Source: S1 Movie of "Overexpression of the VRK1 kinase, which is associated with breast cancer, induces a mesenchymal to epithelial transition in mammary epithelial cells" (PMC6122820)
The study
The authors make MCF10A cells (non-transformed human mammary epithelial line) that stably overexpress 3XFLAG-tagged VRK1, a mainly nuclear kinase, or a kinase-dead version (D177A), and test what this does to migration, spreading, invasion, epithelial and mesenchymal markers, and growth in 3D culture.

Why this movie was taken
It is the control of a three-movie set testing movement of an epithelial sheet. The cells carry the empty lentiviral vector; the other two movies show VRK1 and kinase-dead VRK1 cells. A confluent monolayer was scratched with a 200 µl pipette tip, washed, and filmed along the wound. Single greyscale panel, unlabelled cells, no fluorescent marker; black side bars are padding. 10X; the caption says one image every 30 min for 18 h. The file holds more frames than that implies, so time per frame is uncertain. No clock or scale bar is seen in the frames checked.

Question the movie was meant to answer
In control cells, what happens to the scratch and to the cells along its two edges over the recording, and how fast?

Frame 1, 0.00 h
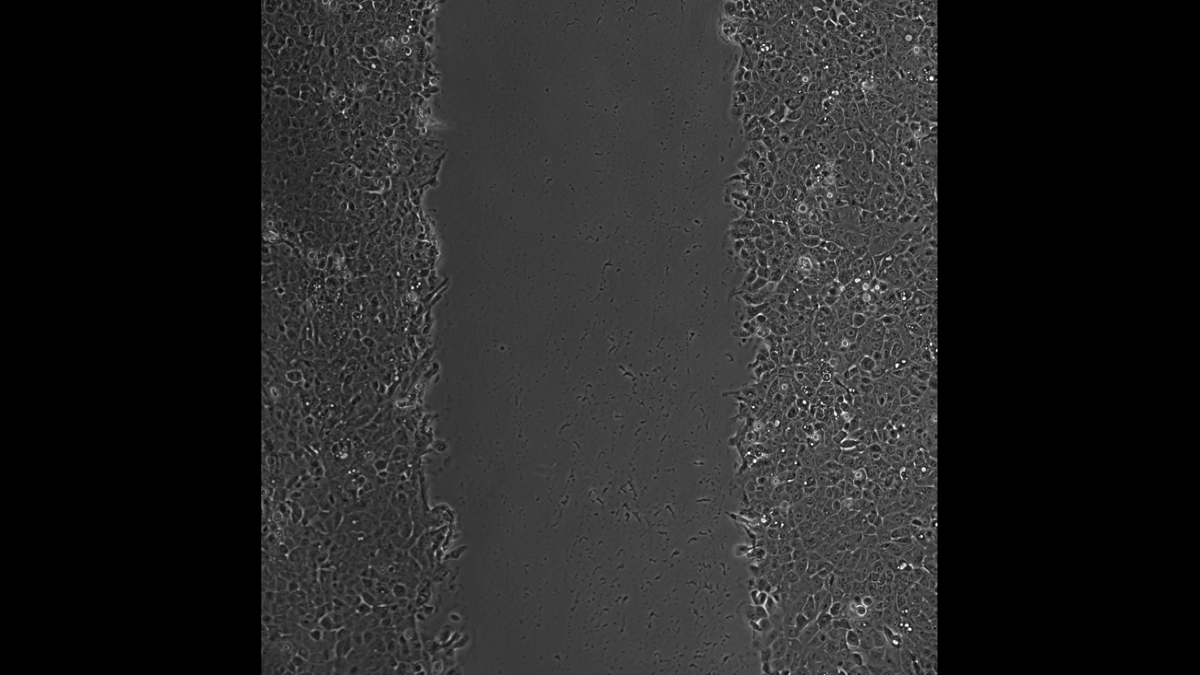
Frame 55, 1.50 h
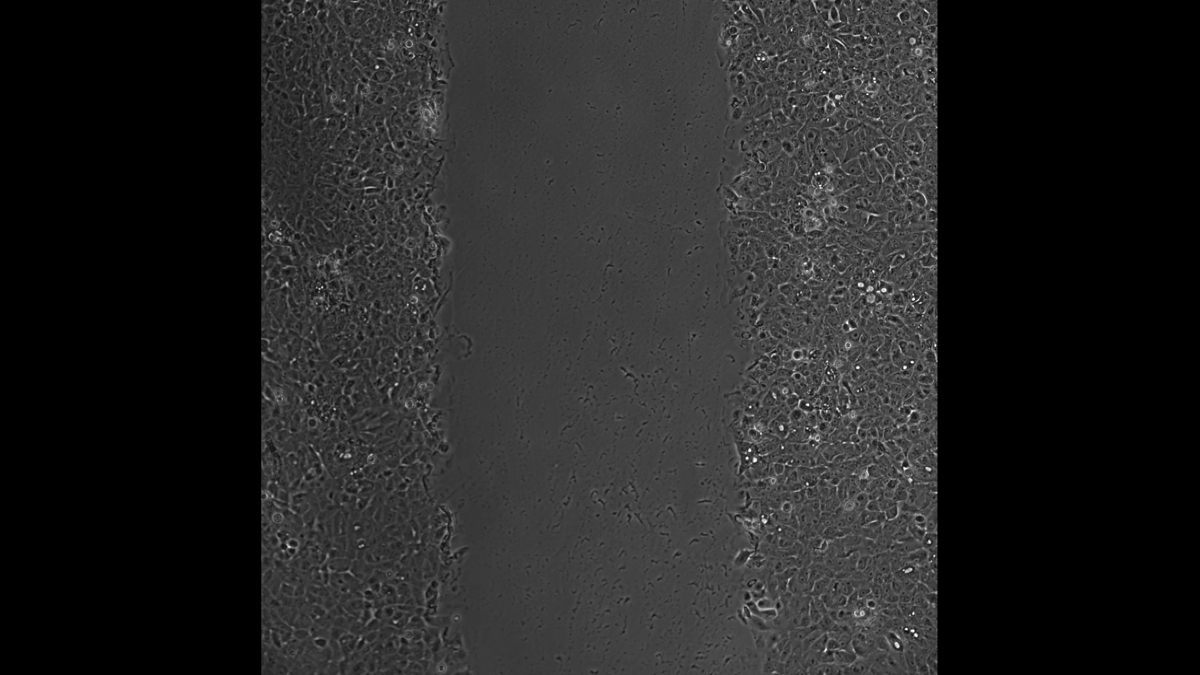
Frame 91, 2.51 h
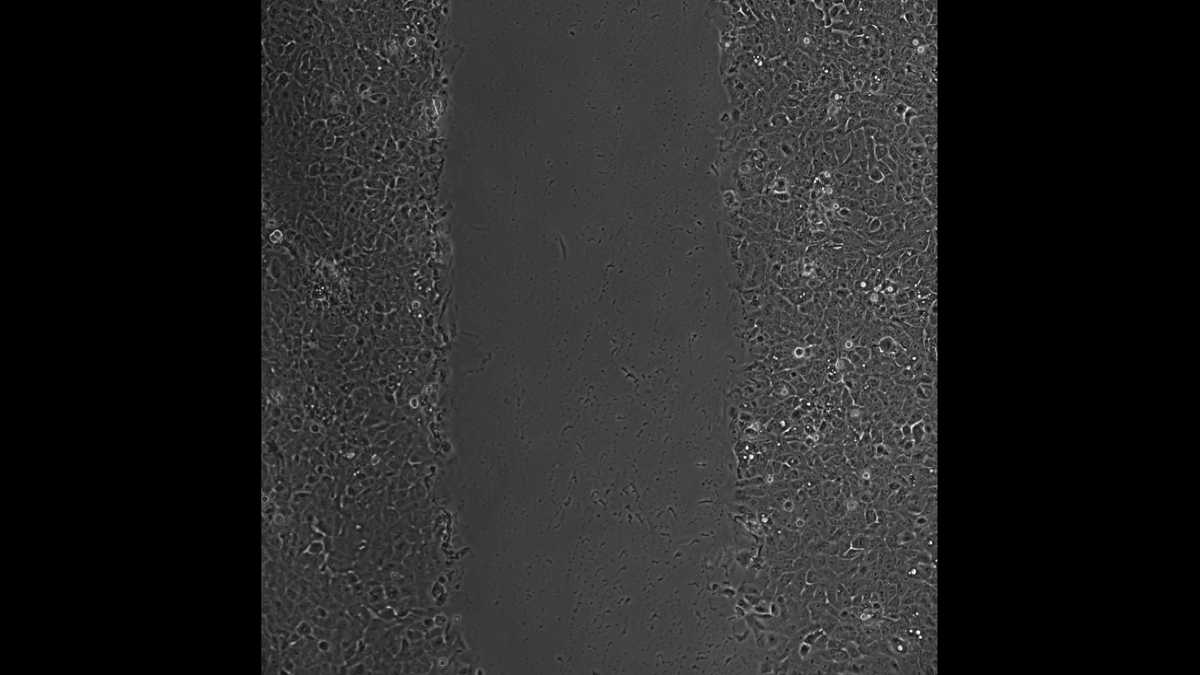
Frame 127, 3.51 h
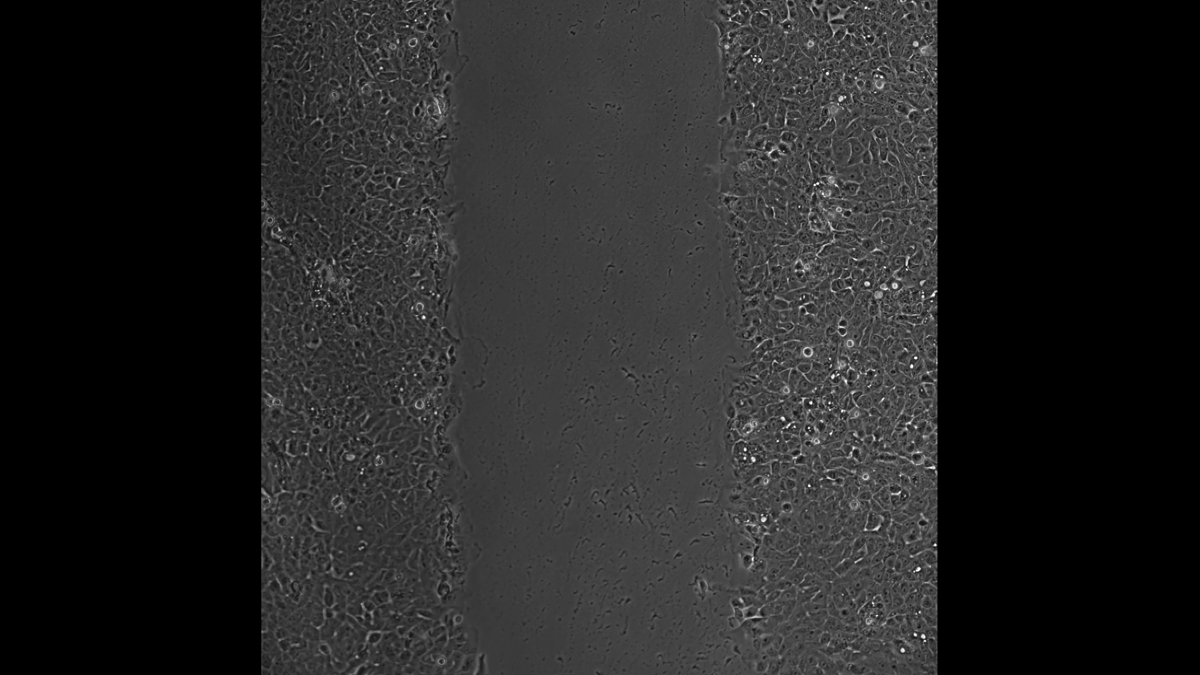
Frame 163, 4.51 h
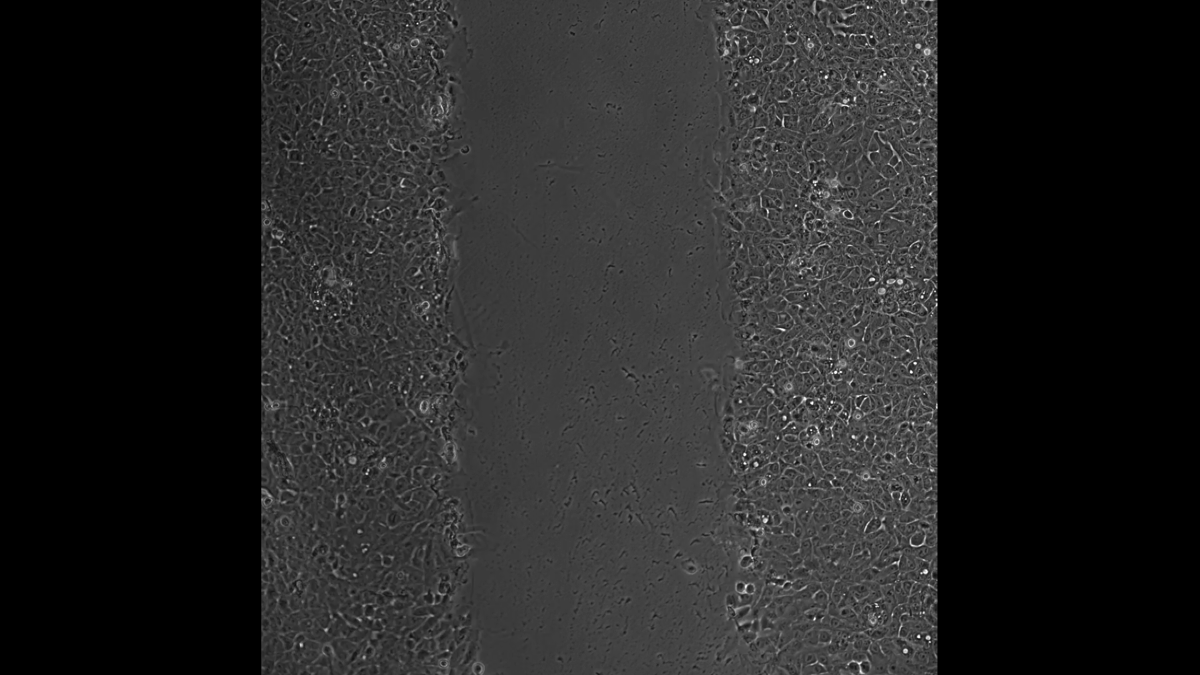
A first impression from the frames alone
Deep right cells slide away from the wound for about 6 h, possibly more with depth, which simple recoil does not predict. Seen: both landmarks shift outward until about 6–6.6 h while the floor fragments hold still, so stage drift is not the cause. The ring then turns back toward the wound at about 7 h. On the contact sheets the deeper cluster moves outward roughly two to three times as far as the ring. Known: elastic recoil from a cut should be fast and largest at the cut edge. Inference: a slow outward slide that grows with depth points to a pull or flow from outside the field, such as another free edge, a density gradient or pre-existing sheet flow, which the wound response later overcomes. The notes guessed relaxation of the cut sheet. The cluster could also be loose bodies moving over the cells.

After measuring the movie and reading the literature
On one side, deep cells first drift away
On one side of one scratched dish, cells several rows back slid about one cell width away from the wound for roughly five to six hours before the closing movement reached them and turned them round; what drove the slide was not tested.

The cause of this motion cannot be tested here: there is no recording before the wound, no unwounded region and no wider field. The motion itself is real, in one bank of one dish.

When a confluent epithelial sheet is cut, cells at the margin crawl into the gap and rows behind are drawn in later. Released tension would instead give a quick retreat, largest at the margin. The first reader saw deep cells on the right move away slowly, and the pixels agree.

The movie holds 36 true images, 30 min apart. After removing 4 px of floor drift, the ring moves 3.6 px outward and three deeper bodies 9-18 px before turning back. The cell layer moves with them: 24 of 24 deep-right rows are outward at 6 h, by a median of about 12 px, roughly 24 µm, and so are 51 of 51 and about 69 of 71 surviving tracks in the two deepest bands. Cells near the edge have meanwhile advanced about 11 px into the wound. The slide increases with depth over about 100 px, then levels off.

Recoil during filming does not explain this: the edge advances from the first half-hour, and the deep slide stays near its peak until about 4.5 h. The still line moves deeper hour by hour, and by 6-7.5 h the whole bank moves inward. Such delayed recruitment is well known, and occasional negative velocities far from a front are mentioned.

A sheet flow from outside the field is my best account. In the lower third, deep cells on both banks move rightward, and the dishes had been washed three times, a possible trigger, since re-stimulated keratinocytes flow without a wound. Some evidence points the other way: the upper two thirds of the deep left also shift outward, by 1-3 px, and about 57 of 121 deep-left tracks are outward. A wound-centred response or a spreading band, weaker on the left, remains possible.

Replication is poor. S3, labelled kinase-dead, shows the same cells as S1 at a fixed offset at 5 of 5 times, with different debris, and Fig 2A shows the same overlap. It is not a second sample, and which line S1 shows is uncertain. A 2024 correction exists that I could not read. S2, the only independent field, drifts outward weakly, with 5 of 24 rows inward at 6 h.

The paper measures wound distance only. This is a local, single-dish case of a known kind of collective flow. The S1-S3 overlap matters more to its readers.

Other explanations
1. Spreading or decompression of a band behind the right edge that pushes cells both ways, or another early wound-centred response (together about 28%). For: still line between advancing edge and retreating depth; strain along x +15% and along y -1% by 6 h on the right; +12.5% along x on the left; small outward shift in upper deep left and weak drift in S2. Against: left-right difference is large (about +12 px against about -1 to -3 px outward, and inward in the lower third); the texture-size proxy shows no enlargement in the deep right (7.26 to 7.21 px, 0-8 h), but it is crude. S2 shows only +4% strain.

2. Elastic recoil as sole cause (about 5%). For: retraction over more than 100 µm is documented after denudation. Against: here it is absent at the edge, slow and sustained. Recoil finished before the first image cannot be seen.

3. Pull by another free edge or density gradient outside the field: a version of the main account, not separable. The level profile over the last 30 px neither proves nor excludes it.

4. Loose bodies sliding over cells (under 3%). The layer itself moves once bright bodies are clipped.

5. Drift, focus or magnification (under 2%). Floor is still after correction; left bank lacks an equal effect; separate exposures (S3) show it.

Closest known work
Nearest: PMC5990758 (opened, passages read). Same: in a migrating sheet, cells far from the front are near rest and 'occasionally negative', with waves travelling back from the front. Differs: confined strips, no scratch; negative velocity is only mentioned. What is left as new: a measured depth and time profile of a sustained retreat of about 24 µm and its reversal, in one MCF10A dish.

PMC3167843 (opened, passages). Same: motion opposite to the wound over more than 100 µm. Differs: begins at the edge within minutes, read as tension release.

PMC4109844 (opened, passages). Same: backward-travelling waves that recruit deeper rows. Differs: no sustained retreat in the passages read.

PMC6131553 (opened, passages). Same: long-range flow that needs no wound edge. Differs: starved and serum-re-stimulated HaCaT.

PMC3053312 (opened, passages): model of correlated flows many cells deep. PMC8064576 (opened, passages): nothing matching found.

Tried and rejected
Stage drift: real (+4 px), removed, slide remains. Loose bodies: rejected. Recoil during filming: rejected. S3 as a replicate: rejected, same cells as S1; technical repeat only. S2 as a clear repeat: rejected, weak, late and patchy. Complete absence on the left: also rejected, weak outward shift in the upper two thirds. Cell enlargement by texture: no clear change, too crude to decide. First PIV run printed nothing; its saved main-movie result agrees with the second PIV. S2 holds 44 distinct images, more than the caption's 18 h implies, so its hours assume 30 min per image.

